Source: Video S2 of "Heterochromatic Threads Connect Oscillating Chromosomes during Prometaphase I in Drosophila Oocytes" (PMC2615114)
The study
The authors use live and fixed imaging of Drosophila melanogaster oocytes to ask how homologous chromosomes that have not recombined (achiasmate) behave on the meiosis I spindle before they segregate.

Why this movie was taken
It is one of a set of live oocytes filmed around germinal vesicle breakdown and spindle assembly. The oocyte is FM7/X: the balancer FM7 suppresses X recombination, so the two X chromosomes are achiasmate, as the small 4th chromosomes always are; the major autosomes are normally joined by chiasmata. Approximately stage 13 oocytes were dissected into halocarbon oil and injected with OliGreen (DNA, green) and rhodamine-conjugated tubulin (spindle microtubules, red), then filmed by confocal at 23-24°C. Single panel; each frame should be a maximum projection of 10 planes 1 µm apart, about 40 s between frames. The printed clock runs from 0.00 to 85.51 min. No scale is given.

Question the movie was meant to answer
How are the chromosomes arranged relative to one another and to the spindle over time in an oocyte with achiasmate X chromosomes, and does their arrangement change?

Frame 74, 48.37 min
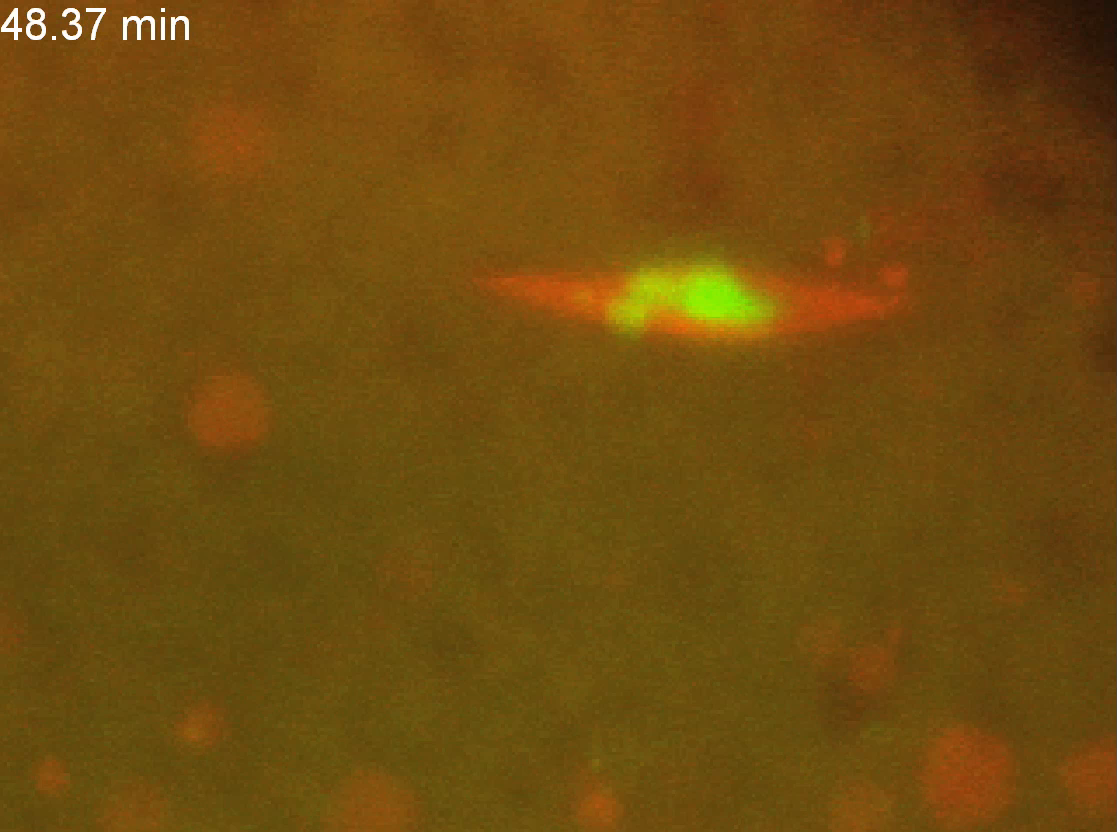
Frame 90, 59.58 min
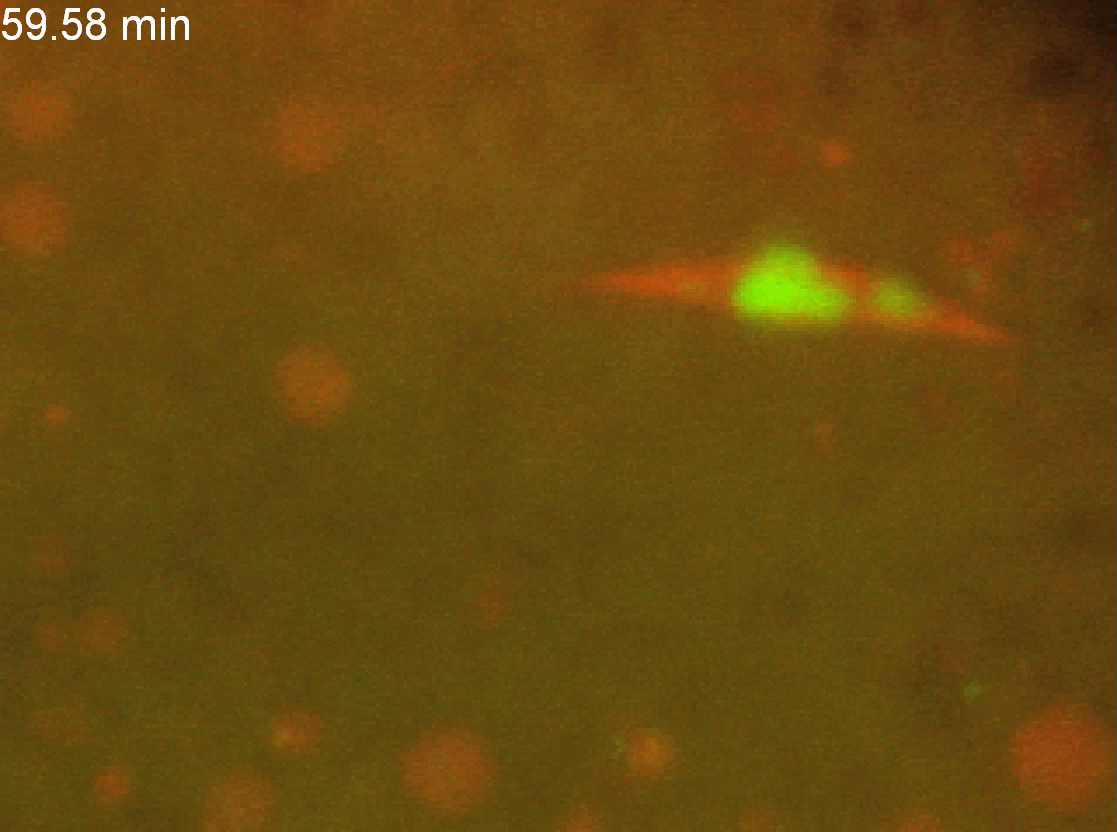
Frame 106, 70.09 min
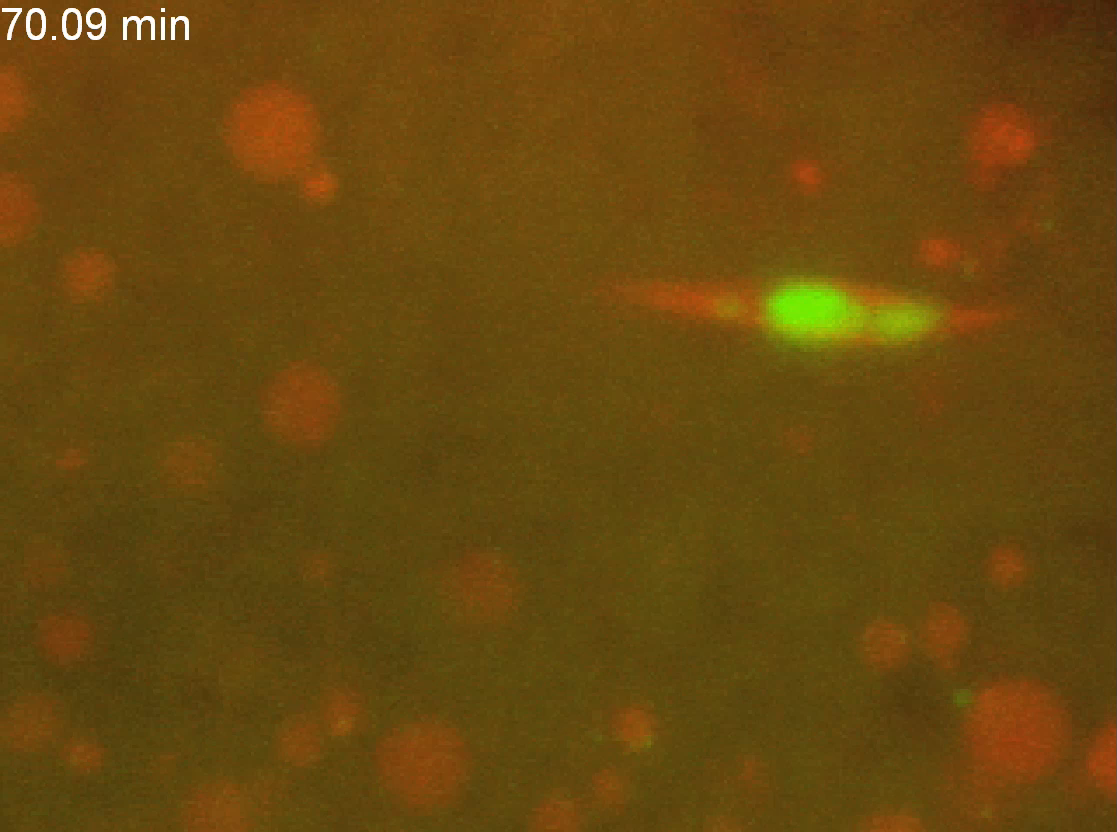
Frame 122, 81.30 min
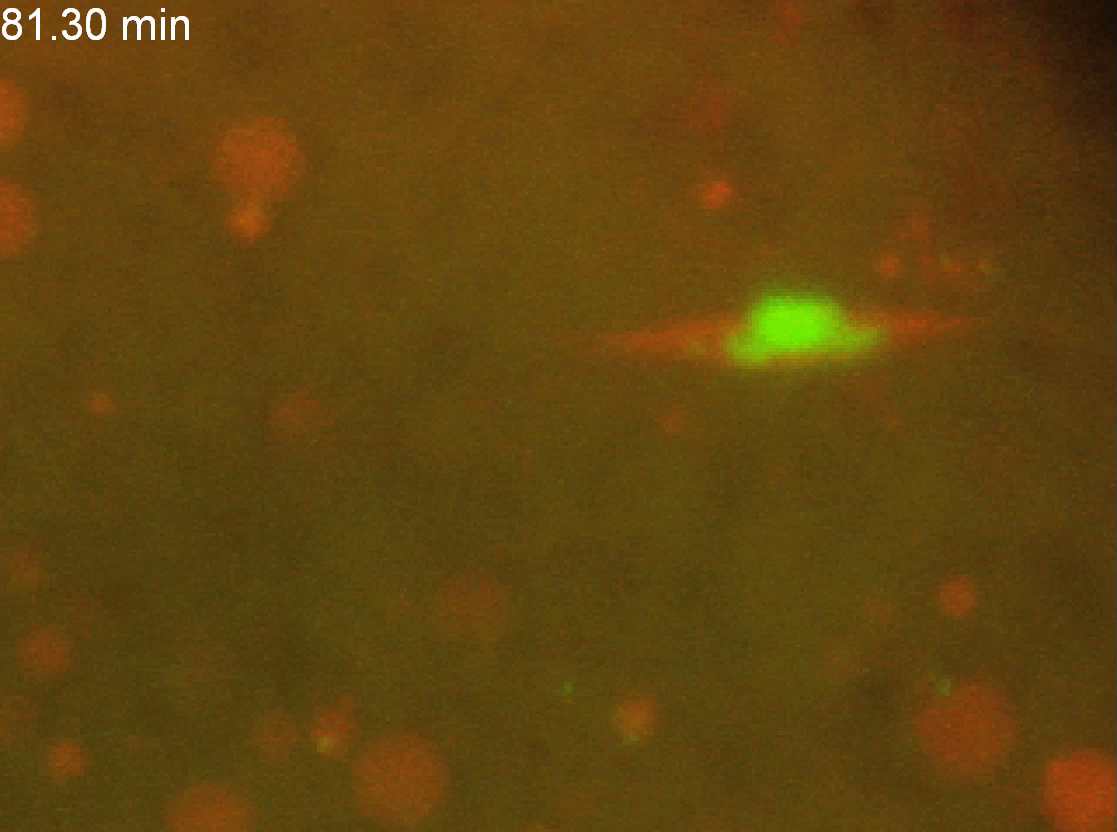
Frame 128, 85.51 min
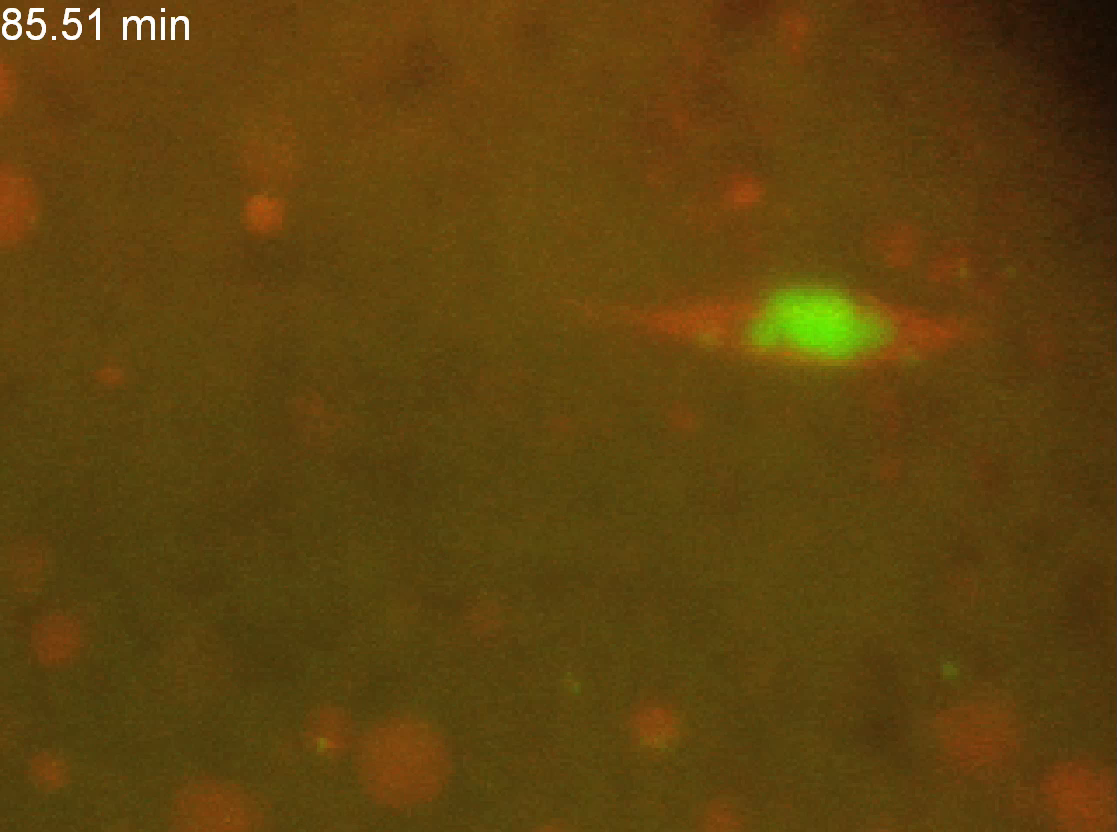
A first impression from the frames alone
Both presumed achiasmate X chromosomes may share one half-spindle and then reorient to opposite poles. In the frames, one outer mass stands clear with no counterpart on the interior side. From about 67 min it is larger and brighter, and by 70 min it is elongated and bridged to the centre. Everything regathers by about 74-75 min, and lobes are visible on both sides by 81 min. My notes measured the outer mass going from about a tenth to just over a fifth of the OliGreen signal while the central mass lost a similar share. It is established that achiasmate homologs can sit on one side of the spindle in this system. The inference is that this oocyte shows non-disjoining placement being corrected live within about 12 min, by returning to the midzone and remaking attachments. Spindle roll could uncover hidden chromatin and mimic both steps.

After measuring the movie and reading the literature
Two unjoined X chromosomes briefly share one half-spindle
In one fly egg cell, a chromosome clump on one side of the division spindle doubles in DNA signal about 67 minutes into filming, as expected if both unlinked X chromosomes had gathered there, and within about seven minutes it rejoins the main chromosome mass; whether the two then turn toward opposite poles cannot be seen clearly.

In this oocyte the X chromosomes lack a crossover, so nothing visible ties them together. The question was whether both came to lie on one side of the spindle and then turned to opposite poles. No label marks the Xs, no raw depth stacks exist here, and attachments were not imaged, so identity is inferred and mechanism is untested.

The first part holds, in one oocyte. From about 52 to 66 min one clump on the outer side holds about 10% of the DNA signal. At 67-70 min it holds 20-23%: 0 of 19 frames before and 5 of 5 after exceed 18%, whatever threshold or intensity cap is used. The central mass loses a matching amount while the total stays level. By 73-75 min the clump has rejoined the centre.

The amount fits two Xs. Earlier in this oocyte, with one lobe on each side, each held 9-14%. In Video S7, where the authors identify the Xs, one X measured 12-16%, the joined pair 24-25% and autosomal masses 31-45%. Some measurements pull the other way. A simple distance window shows a smaller rise. A small interior dot brightens in the same frames, so tilt is possible. At 71-72 min the outer half holds 39-43%, more than two Xs, so autosomes had probably slipped as well.

An earlier step may matter more. An X-sized lobe stood on the interior side at 51 min, sank into the main mass, reappeared briefly near 57 min and was gone by 59 min. If it is the X that later joined its partner, it crossed the midzone, but it cannot be followed inside the mass.

The second part is weak. Late right and left shoulders look similar by 81-85 min, yet neither separates, and autosome arms or roll would look the same.

The source paper says of this movie only that the Xs moved to opposite sides and returned. Sharing a half-spindle, returning together, crossing and opposite placement are its central findings in other oocytes, and its discussion already proposes correction. S4, S5 and S7 (3 of 3) show a two-X mass on one side. The X/X control is a single mass in 15 of 15 later frames, though 5 of 7 early frames split into touching pieces.

I conclude that the shared half-spindle is real and probably holds both Xs (about 80%), that crossing is somewhat likely (about 60%), and that final opposite placement is undecided (about 45%). It is one more, undescribed case of a published behaviour. Centromere-tagged X and FM7 in raw stacks would settle it.

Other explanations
(a) Roll or tilt uncovers a second X already lying over the first on the outer side (about 10%). For: dot brightens in the same frames; maximum projection hides overlap. Against: core loses matching signal, and frame 101 shows the new signal on the core side before the lobe separates. Both Xs would still share the side. (b) Part of a slipped autosome pair moves out (about 10%). For: the paper reports slippage, and the outer half holds 39-43% at 108-109. Against: whole autosomal masses in S7 are 31-45%, more than 20-25%; a stretched part is not excluded. (c) Gain, bleaching, clipping or splice: rejected by steady total, capped-intensity test and no jump. (d) Added fourth chromosome: about 2%, too small. (e) For the late shoulders: autosome arms, blur or roll; not excluded, about as likely as X redistribution.

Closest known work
Nearest: PMC2615114 (source, opened): same-side Xs, joint return, crossing and later opposite placement, all in other oocytes. What is left as new is only that the S2/S3 oocyte also does the first two, with a DNA-amount measurement. PMC2631148 (Bosco perspective, opened): restates same-side Xs and movement in unison. PMC3154956 (gamma-tubulin, passages opened): Xs on the same end of the metaphase mass in 28% of mutant oocytes and properly placed in 100% of wild type; fixed-image orientation, not a live correction. PMC4207608 and PMC11809923: search entries only, not opened.

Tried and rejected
Gain, bleaching, clipping and splicing as causes of the doubling. Fourth chromosomes as the added mass. A fixed 50-px window as the measure of lobe size: it mixes lobe position with amount and gives 21-23% at frames 88-91. A dilated-core mask for the late shoulders: it merged them into one ring. S4 for calibration: its saturated core is over-split. S5 for final opposite placement: the end frames are one or two touching masses, not resolved. Spindle length at the end: the red channel fades.

